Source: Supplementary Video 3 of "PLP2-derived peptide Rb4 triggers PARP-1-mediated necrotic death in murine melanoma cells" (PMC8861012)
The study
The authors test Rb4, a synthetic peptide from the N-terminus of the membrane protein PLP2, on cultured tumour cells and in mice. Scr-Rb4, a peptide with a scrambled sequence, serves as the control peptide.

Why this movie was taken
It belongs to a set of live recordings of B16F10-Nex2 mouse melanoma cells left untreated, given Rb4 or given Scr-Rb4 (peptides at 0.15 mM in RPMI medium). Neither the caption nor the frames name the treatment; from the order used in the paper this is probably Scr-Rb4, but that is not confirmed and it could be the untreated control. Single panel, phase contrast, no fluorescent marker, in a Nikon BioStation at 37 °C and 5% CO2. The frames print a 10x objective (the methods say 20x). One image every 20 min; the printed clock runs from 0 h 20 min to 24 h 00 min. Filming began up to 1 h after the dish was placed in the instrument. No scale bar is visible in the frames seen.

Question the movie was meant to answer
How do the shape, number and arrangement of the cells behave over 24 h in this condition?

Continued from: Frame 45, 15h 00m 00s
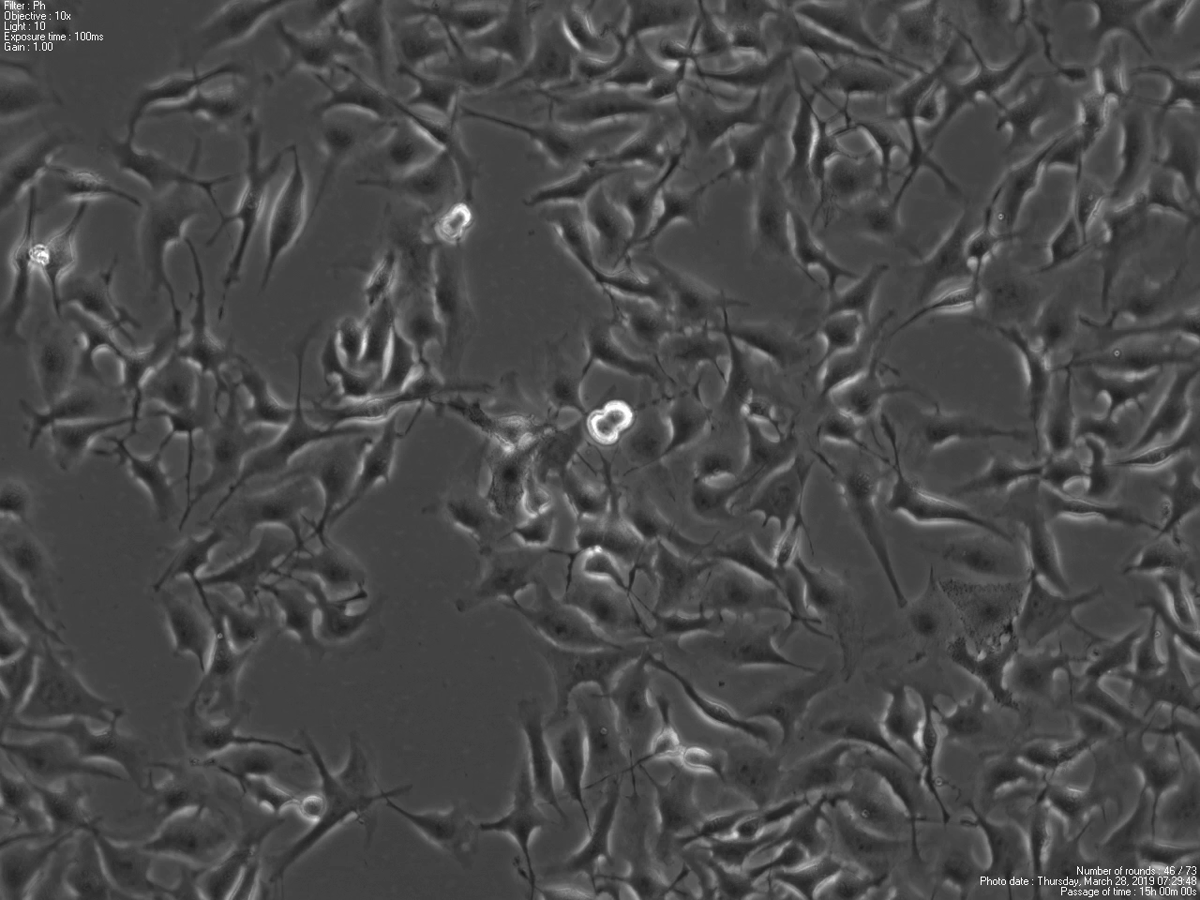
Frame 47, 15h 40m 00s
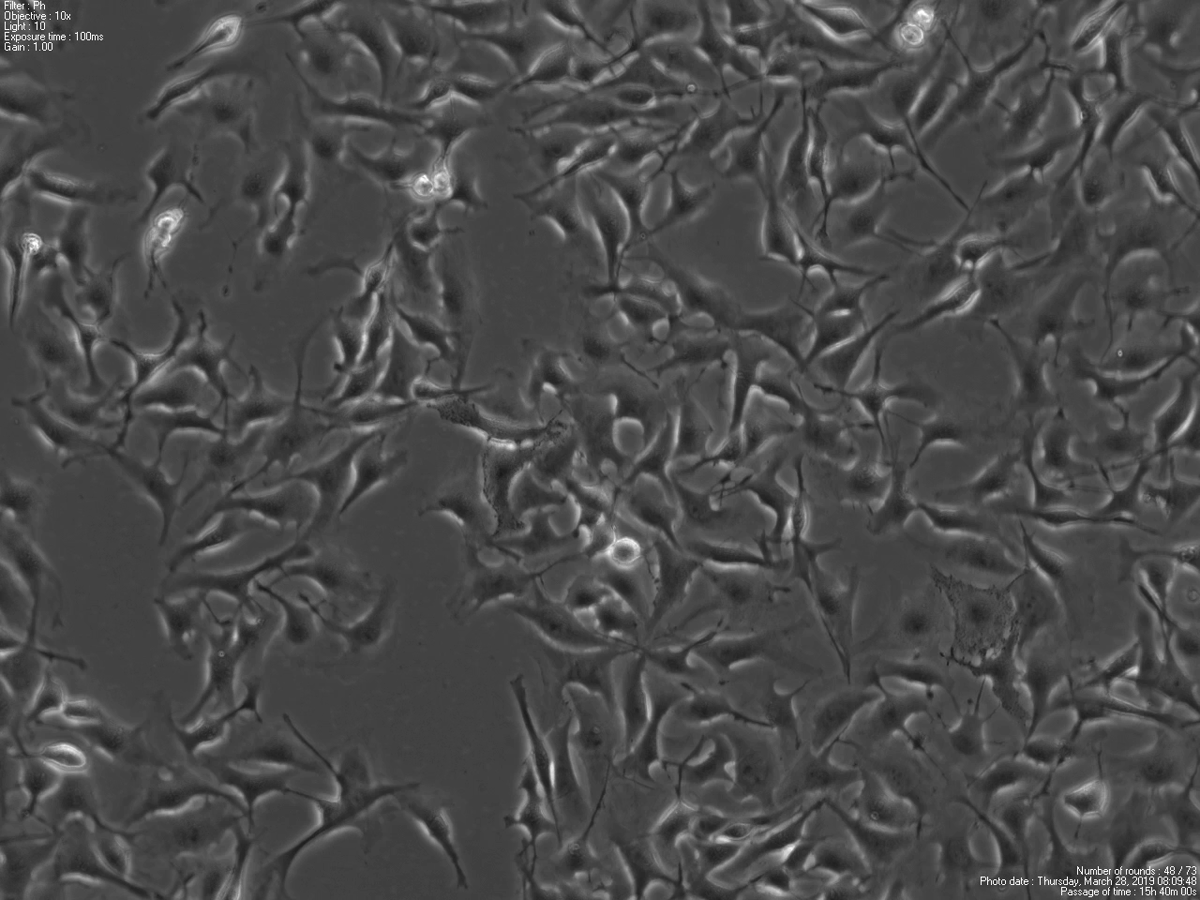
The melanoma cells are completing divisions at several sites, and cell flattening is as quick as before. The tight doublet beside the central cluster had lost its rounded form by 15 h 20 min, leaving low cells. A lens-shaped spindle in the upper left formed a separated doublet by then, tethered by thin strands at both poles, and its daughters were small flat cells by 15 h 40 min. The strands suggest that retraction fibres again kept the dividing cell anchored. A pair beside the dead sphere also respread, while the sphere remained.

A cell inside the central cluster has stayed round from 15 h 20 min to 15 h 40 min, probably in mitosis, with its division not yet seen. New doublets at the upper left and top also await an outcome.

The granular cells left by the contracted partner remain attached and have spread with dark, ragged margins, which further weakens early death. Like the speckled pair on the right, they came from a granular mother, so the trait seems to pass to daughters and does not prevent division. It might reflect melanin granules or membrane ruffles, which phase contrast cannot distinguish.

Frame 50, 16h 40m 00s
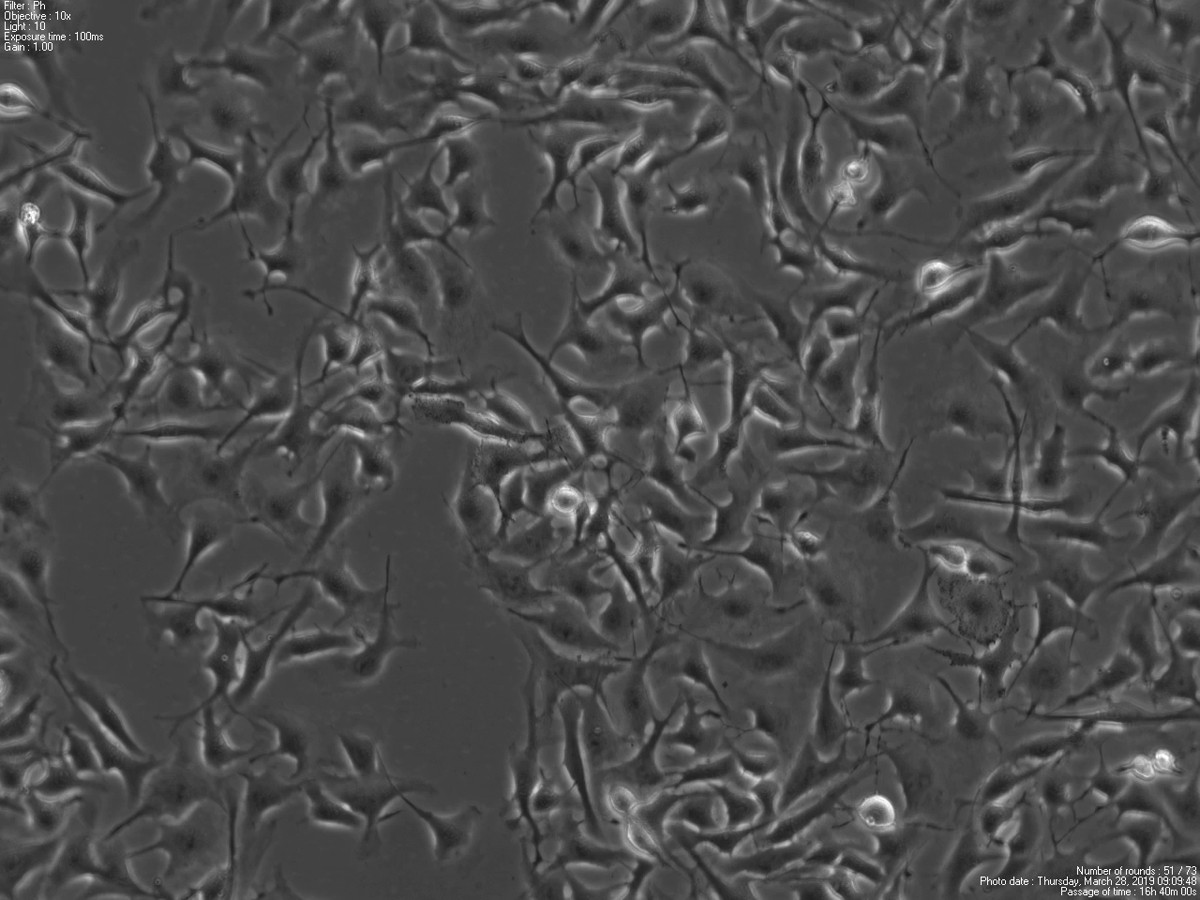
The melanoma cells are still dividing at many sites, and most pending divisions have now resolved. The doublets at the upper left and top had lost their rounded form by 16 h. The sphere inside the central cluster also gave way to low cells, so division is likely although its cleavage was missed. On the right, two lens-shaped cells at 16 h became doublets by 16 h 20 min and flat daughters by 16 h 40 min; a third reached the doublet stage at 16 h 40 min. Rounding, cleavage and respreading therefore still take well under an hour despite crowding.

Between divisions, cells keep reshaping the network. On the right, one long spindle lies across another almost at right angles, suggesting that contact does not always stop or align these cells; weak contact inhibition is a possible reason. The large bare area left of the central cluster remains unfilled.

The dead sphere persists without a clear new loss. Several fresh rounded cells await an outcome.

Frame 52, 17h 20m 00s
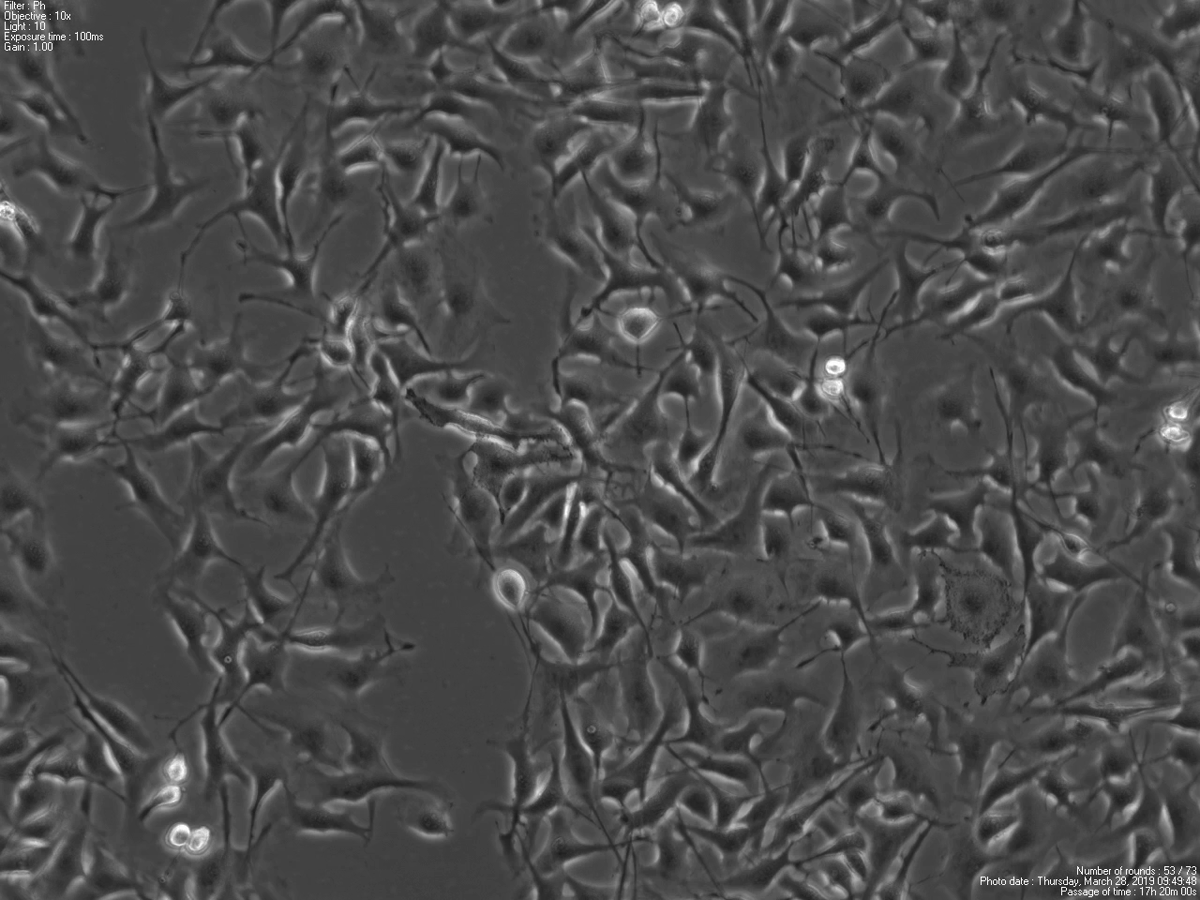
The melanoma cells are still dividing across the network, and neither crowding nor the condition has visibly slowed the cycle. The right-hand lens-shaped cell stretched into a tethered doublet by 17 h and became flat daughters by 17 h 20 min. The sphere inside the central cluster and the pair above the broad speckled cell had flattened by 17 h. Two doublets near the central cluster and one beside the speckled cell came and went within single images, while a sphere at the right edge became a doublet. At lower left, two groups of bright bodies now lie together where one sphere was seen at 17 h. They may be near-synchronous divisions of related cells, but their outcome is open.

The crossed spindle has lost its long extension across its neighbour, so that overlap was transient; tail retraction or repulsion is possible. The speckled cell holds its place while neighbours divide. The dead sphere has shifted with its neighbours to the left edge, and no new death is clear.

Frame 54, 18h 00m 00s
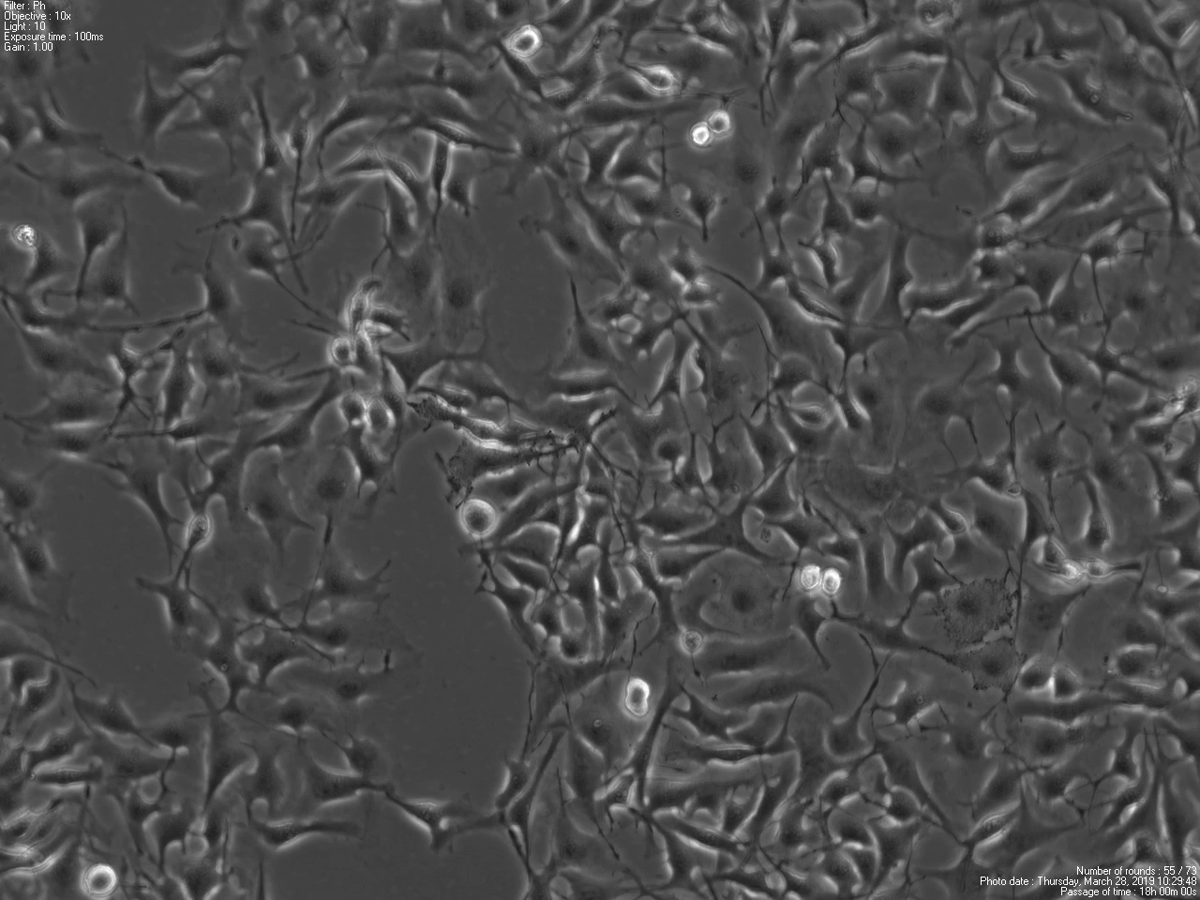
The melanoma cells are still completing divisions, and several stages can be linked within 40 minutes. The tethered cell at the central cluster's upper side split by 17 h 40 min and gave low cells by 18 h, while a lens-shaped cell in the upper centre became a doublet over the last image. The teardrop cell bordering the bare gap elongated into a pair and then flattened. The two bright groups at lower left had flattened by 17 h 40 min, which supports near-synchronous divisions; kinship remains a guess. Fresh spheres and doublets await an outcome, so entry into mitosis has not visibly slowed.

Cells from both sides now bridge the lower end of the gap, probably by protruding until they touch and hold, though most of the gap stays bare.

Beside a broad flat cell, a small spread cell has drawn in to a small, granular, round body by 17 h 40 min and is still round at 18 h, tethered by a beaded strand. Its size and granular surface leave early death possible, but slow mitosis or a temporary detachment could look the same. The old dead sphere also persists, and the speckled cell has not moved.

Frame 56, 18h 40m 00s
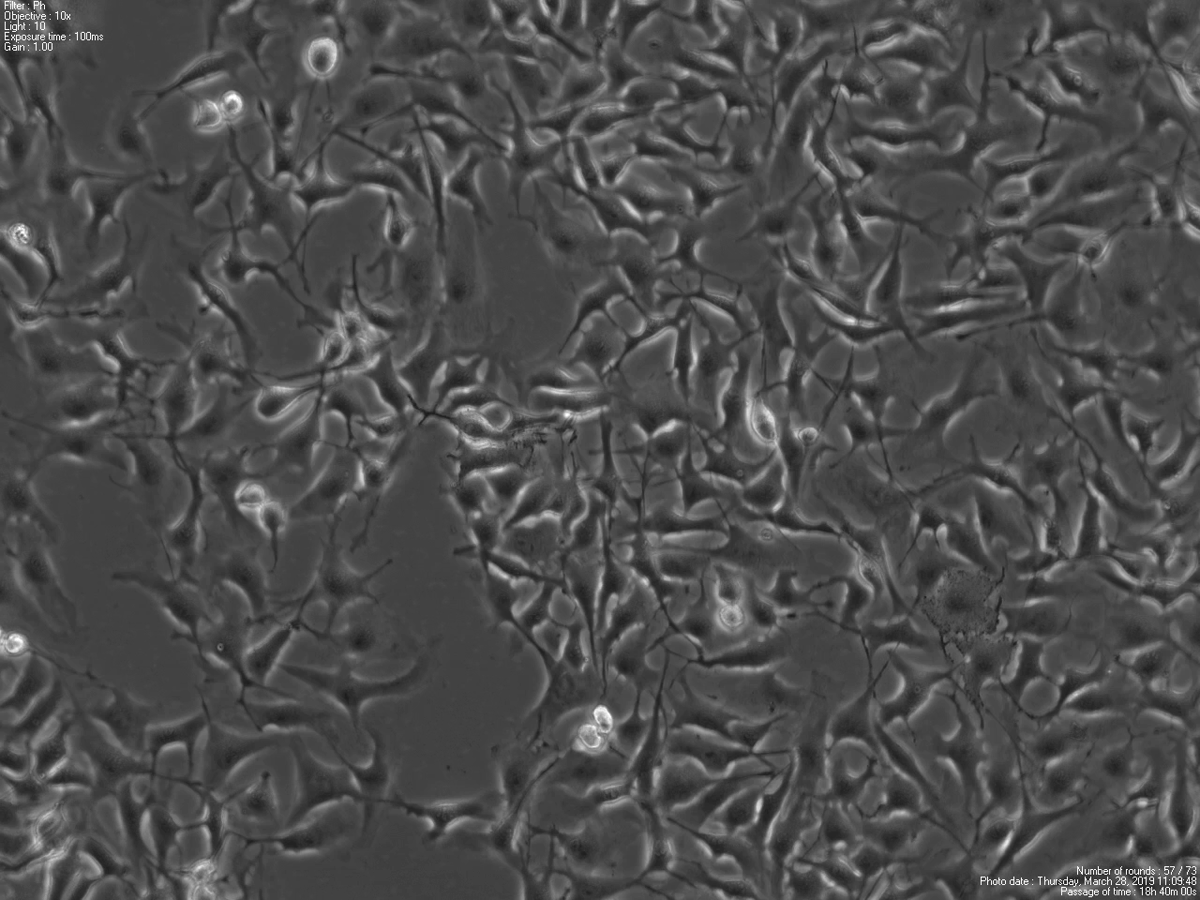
The melanoma cells are still entering and completing mitosis quickly, and again a very flat cell dismantles its spread form to divide. The broad cell right of the central cluster, spread thinly at 18 h, had contracted by 18 h 20 min into a refractile teardrop and became two joined bodies by 18 h 40 min. It probably released most integrin adhesions while cortical myosin tension rounded it up, as mitotic cells generally do. The lower body remains bright, so respreading is incomplete.

The earlier doublets at the top and beside that cell, and the sphere at the central cluster's edge, had given way to low cells by 18 h 20 min. A lens-shaped cell left of the bare gap has since become a pair, and new doublets at upper left and below the cluster await an outcome.

The small granular body beside the broad cell was gone by 18 h 20 min and a low, flat cell lies in its place, so it probably respread, although detachment beneath or beside a neighbour cannot be excluded. The dead sphere and speckled cell persist, and the gap stays largely bare.

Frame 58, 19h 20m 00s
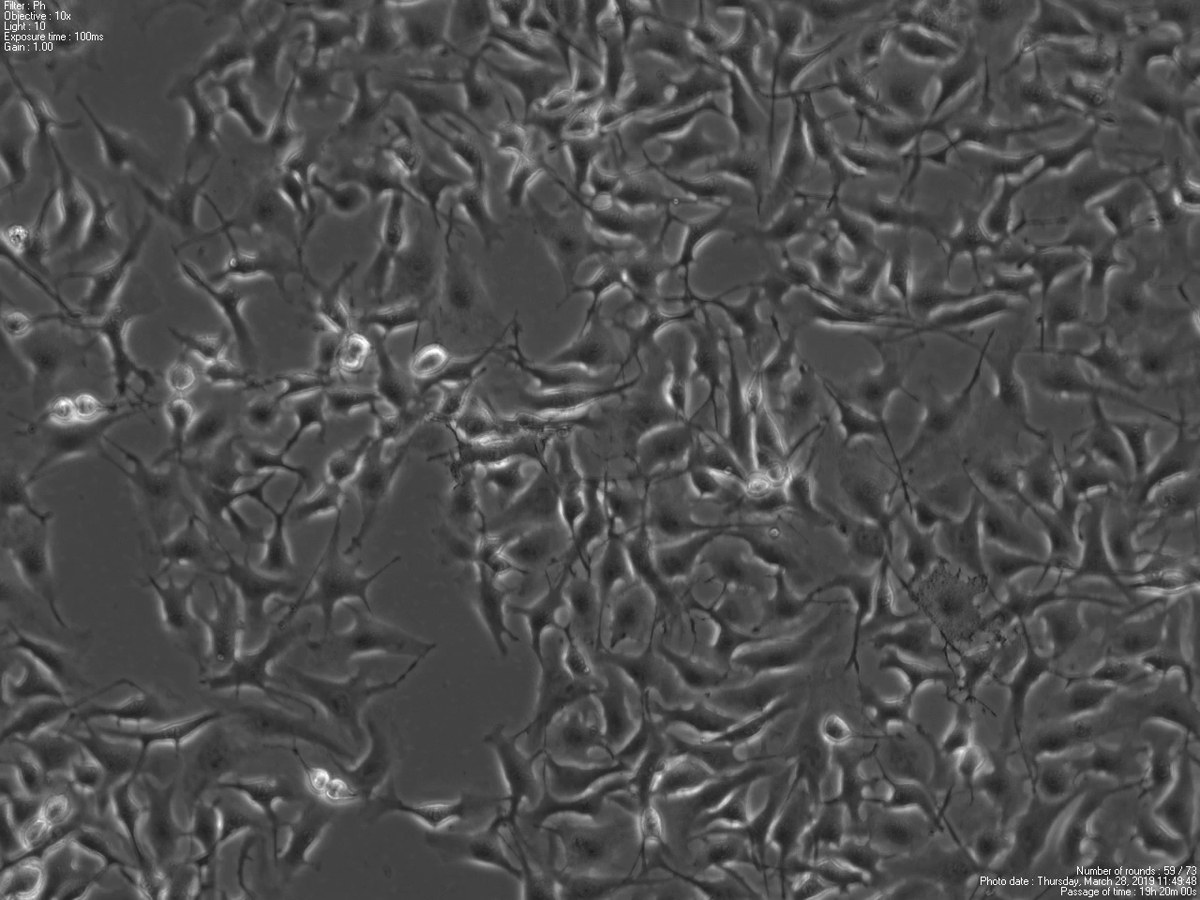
The melanoma cells left of the central cluster are passing through a cluster of mitoses, within a field-wide rise. At 19 h, two rounded cells, two doublets and a lens-shaped cell lie close together there, and by 19 h 20 min most have given way to small stellate cells. They make up five of about a dozen rounded or dividing cells in the whole field, which had shown roughly seven at 18 h 40 min. One of these cells was a low, elongated teardrop at 18 h 40 min, a doublet at 19 h and flat daughters at 19 h 20 min. The oval cell farther left is now two bodies stacked along its former long axis. Such clustering could reflect sister lineages staying in phase, or chance in a dense culture.

The pending doublets, including the broad cell right of the central cluster, had flattened by 19 h, completing that division. Above the gap, a spindle has rounded into a refractile oval, and new doublets at lower left and far left await an outcome.

A small round body below the dead sphere has persisted for two images, so mitosis or death remains open. The speckled cell and most of the bare gap persist.

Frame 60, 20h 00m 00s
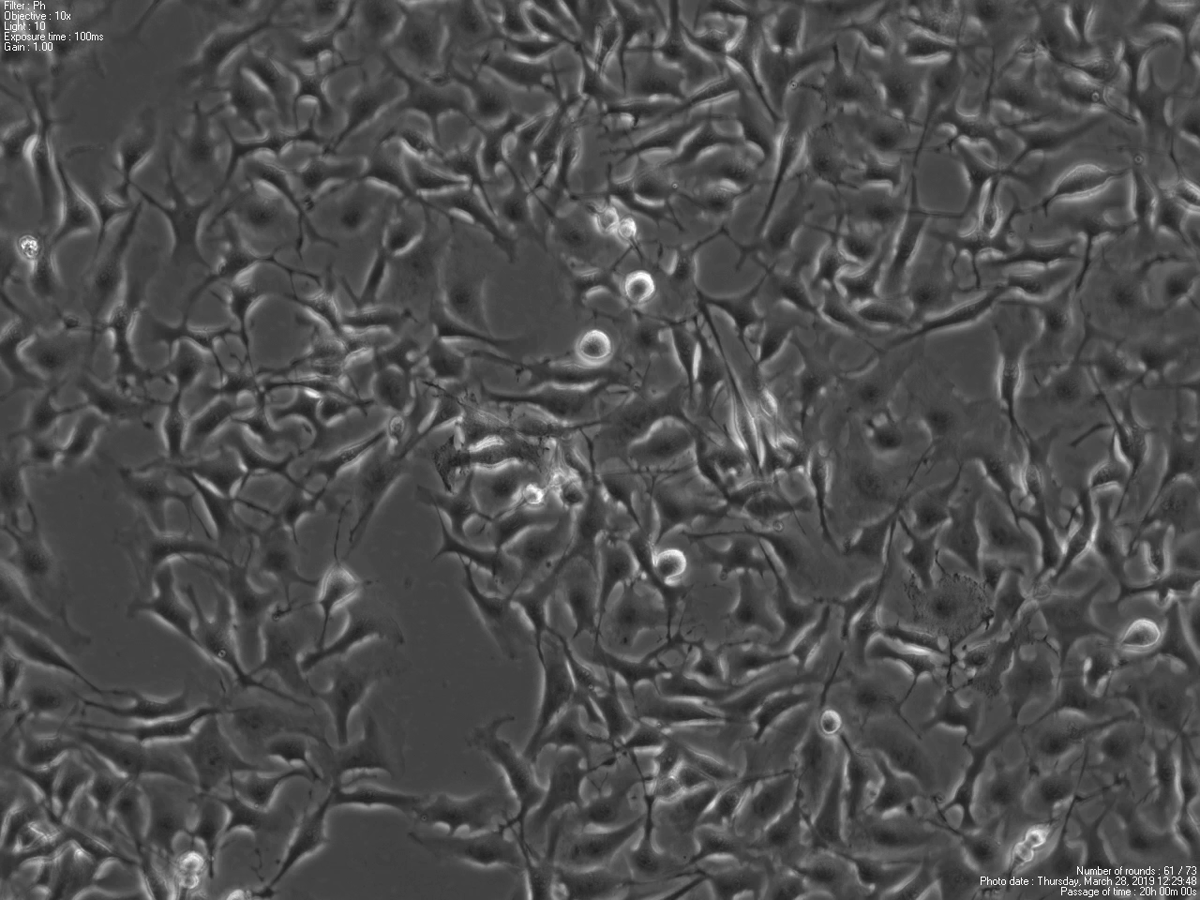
The melanoma cells left of the central cluster have finished their local burst of mitosis, and a new set of cells is dividing elsewhere. The refractile oval above the gap had given way to low cells by 19 h 40 min, as had the lower left doublet. The body below the dead sphere also disappeared, which favours mitosis over death, although I cannot identify its daughters.

Around the central cluster, two spheres and a doublet appeared above it and another sphere below it, all within the last image. Going from spread to round in under 20 minutes fits adhesion release with cortical contraction at mitotic entry. Further right, a teardrop and a doublet await an outcome. Within the cluster, small, lumpy bright bodies could be a blebbing division or an early death.

A small, smooth sphere near the lower centre has stayed round through three images and appears slightly smaller, so mitotic delay or death is possible. The speckled cell, the dead sphere and most of the bare gap persist.

